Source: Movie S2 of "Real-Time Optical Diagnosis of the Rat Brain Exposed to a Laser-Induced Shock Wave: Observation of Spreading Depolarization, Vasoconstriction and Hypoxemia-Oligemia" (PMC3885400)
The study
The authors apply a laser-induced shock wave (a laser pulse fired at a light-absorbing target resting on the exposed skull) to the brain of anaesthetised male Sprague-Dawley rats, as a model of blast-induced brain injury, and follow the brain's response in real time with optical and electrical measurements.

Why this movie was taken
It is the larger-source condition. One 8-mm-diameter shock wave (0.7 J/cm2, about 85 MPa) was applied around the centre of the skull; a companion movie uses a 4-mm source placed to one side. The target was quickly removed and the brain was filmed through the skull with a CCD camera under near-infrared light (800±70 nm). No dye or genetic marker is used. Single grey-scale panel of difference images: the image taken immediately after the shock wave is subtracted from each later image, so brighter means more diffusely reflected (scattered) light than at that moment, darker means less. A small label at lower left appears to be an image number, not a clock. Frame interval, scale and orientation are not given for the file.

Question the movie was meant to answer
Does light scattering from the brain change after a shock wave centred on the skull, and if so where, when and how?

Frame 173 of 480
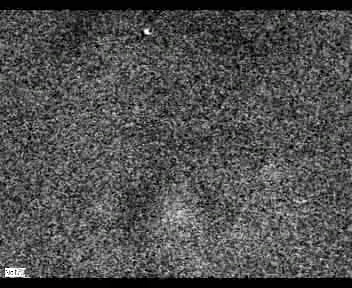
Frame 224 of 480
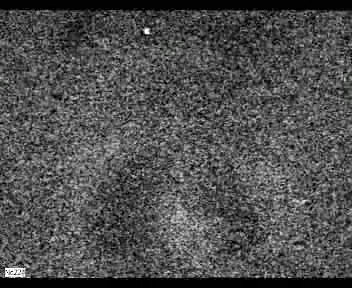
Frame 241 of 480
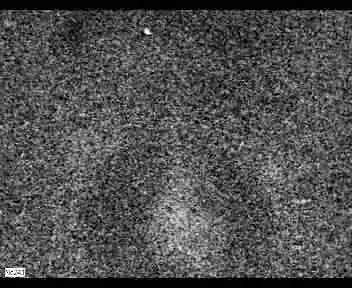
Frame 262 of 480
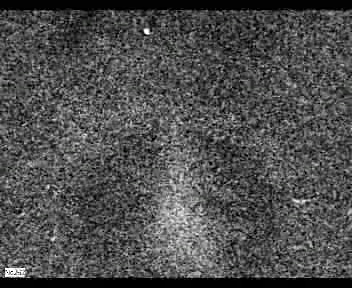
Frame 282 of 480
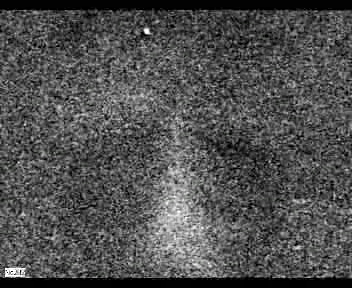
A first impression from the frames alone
One midline-centred insult is followed by two travelling waves, one per hemisphere, with similar pace but different strength and polarity. Seen: dark bands separate from both sides of the focus. In the first hemisphere a bright rim clearly advances ahead of dark tissue, about a fifth of the image width per hundred images. In the second, the dark phase dominates and the bright phase is plain only near the far margin (about 348-384), trailing its partner. Known: spreading depolarization gives multiphasic scattering and blood-volume changes and rarely crosses the midline in rats. Inference: two depolarizations were probably ignited almost together, and the second hemisphere either depolarized less synchronously or had a different vascular response or baseline.

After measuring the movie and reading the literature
Paired brain waves, the right one later in front
In one filmed rat, a shock wave over the middle of the skull was followed by a slow bright-then-dark wave in each half of the brain, and the wave on the right of the image reached the front about half a minute later, usually with a fainter bright edge.

Not testable here: no electrodes, sham or second central-source animal accompanies this movie. Everything below rests on one animal.

A shock wave centred on the skull was followed by a travelling wave in both image halves (2 of 2). Each has a bright rim and then a dark band, leaving the posterior midline and running forward. Kymographs slope continuously, so these are not fixed patches changing in turn, and drift was only 1.3 pixels.

The first reader's difference in polarity is not supported. Both sides brighten and then darken. The right side already carried an offset in the difference image, darker in front and brighter behind, which helps hide its rim. The rim is weaker on the right in 10 of 12 rows; the foremost and rearmost rows do not show it. Uneven lighting or skull could contribute, because raw images are missing.

The pace differs modestly. With the midline at column 175, the right bright peak is late in 7 of 12 rows, all in the front and middle, and indistinguishable from its partner in the five rearmost. The dark edge is also late in 7 of 12, less consistently. Late arrival of the bright peak near the front survives every midline I tried. Whether the lag grows does not: it grows at columns 173 and 175, only for the bright peak at 178, and not detectably at 183. The skull photograph in Fig 5B puts the midline near 172-176, favouring growth. Against this, the authors' arrowheads draw the two fronts roughly level.

Bilateral spreading depolarization is the best explanation (about 80%, inferred). My estimate of 2.1-2.8 mm/min rests on inferred scale and timing, and lies within the paper's range. Fig 4 links such a scattering change to a DC shift, but for the 4-mm source. In Movie S1 the off-centre source gives a wave on its own side, with 4.5% of contralateral pixels brightening and 26.8% darkening past threshold. That favours near-simultaneous ignition on both sides over crossing; one focus astride the midline and two foci cannot be separated. Slower travel, later ignition and regional differences as causes of the lag are untested.

The source paper already reports propagation over both hemispheres and occasional occipital origin. Bilateral depolarization after broad impact is also known: 16 of 18 animals in PMC6893232, and rats in PMC8584184. Uneven propagation is ordinary (PMC7393358). What remains is an unreplicated left-right lag in one animal, so interest is low.

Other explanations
(1) Baseline offset in the difference image creates the apparent polarity difference: P~0.85 for that claim. For: pre-wave offsets and biphasic traces. Against: it does not explain the weaker rise measured from local baselines, or the lag.
(2) Uneven illumination, skull thickness or curvature scales the bright rim: P~0.45 as contributor. For: raw light levels unavailable; equal frame noise (about 29 both sides) is uninformative. Against: simple gain would not switch the fall ratio from front to back, nor move timing.
(3) Later ignition on the right (constant lag) rather than slower travel: P~0.25. For: at midline 183, or for the dark edge at 178, lag growth is not distinguishable from zero. Against: the photograph places the midline near 172-176, where growth is positive.
(4) Wrong midline or tilted head creating the whole lag: P~0.12. Against: the bright front lag remains for axes 169-183.
(5) Drift, target removal or fixed patches: P~0.03. Against: 1.3 px drift, continuous slopes. A sham movie is lacking.
(6) One wave crossing from one hemisphere into the other: P~0.1. Against: mirror-like sideways departure; S1's wave stays on its side (falling-slope pixels 97.6% v 26.8%, rising 97.5% v 4.5%). The 26.8% is not zero, and that window includes persistent medial and posterior dark change.

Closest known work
NEAREST: PMC3885400 (source, opened): the same bilateral bright-then-dark wave, posterior origin and speed. Left over: a left-right lag and usually weaker right rim, not stated in the passages read.
PMC6893232 (opened, passages): closed-skull impact with a 5-mm tip spreading force over both hemispheres; 16 of 18 animals with SD had it in both hemispheres, 2 in one. Same: broad insult, bilateral SD. Differs: impact; no left-right timing in the passages read.
PMC8584184 (opened, passages): closed head injury in rats, SD in one or both hemispheres; suggests multisite initiation or a different propagation pattern. Differs: weight drop.
PMC7393358 (opened, passages): SD in mouse cortex propagates unevenly. Differs: KCl or light trigger, unilateral.
PMC8177106 (search result only, not opened): later laser shock wave work.

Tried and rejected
Opposite polarity: not supported. 'Weaker at every level', my earlier wording: withdrawn, 10 of 12 rows. Lag growth independent of midline: withdrawn, it vanishes at x=183 and for the dark edge at x=178. Drift as cause: 1.3 px. Clipping and duplicate frames: none of note. Noise as a proxy for raw brightness: uninformative. Per-pixel arrival close to the midline in rear rows: unusable, 199-frame false lags from the fading bright column. Row 56 at x=183: unstable, interval from -245 frames. A lag in S1: not applicable, source is on one side.

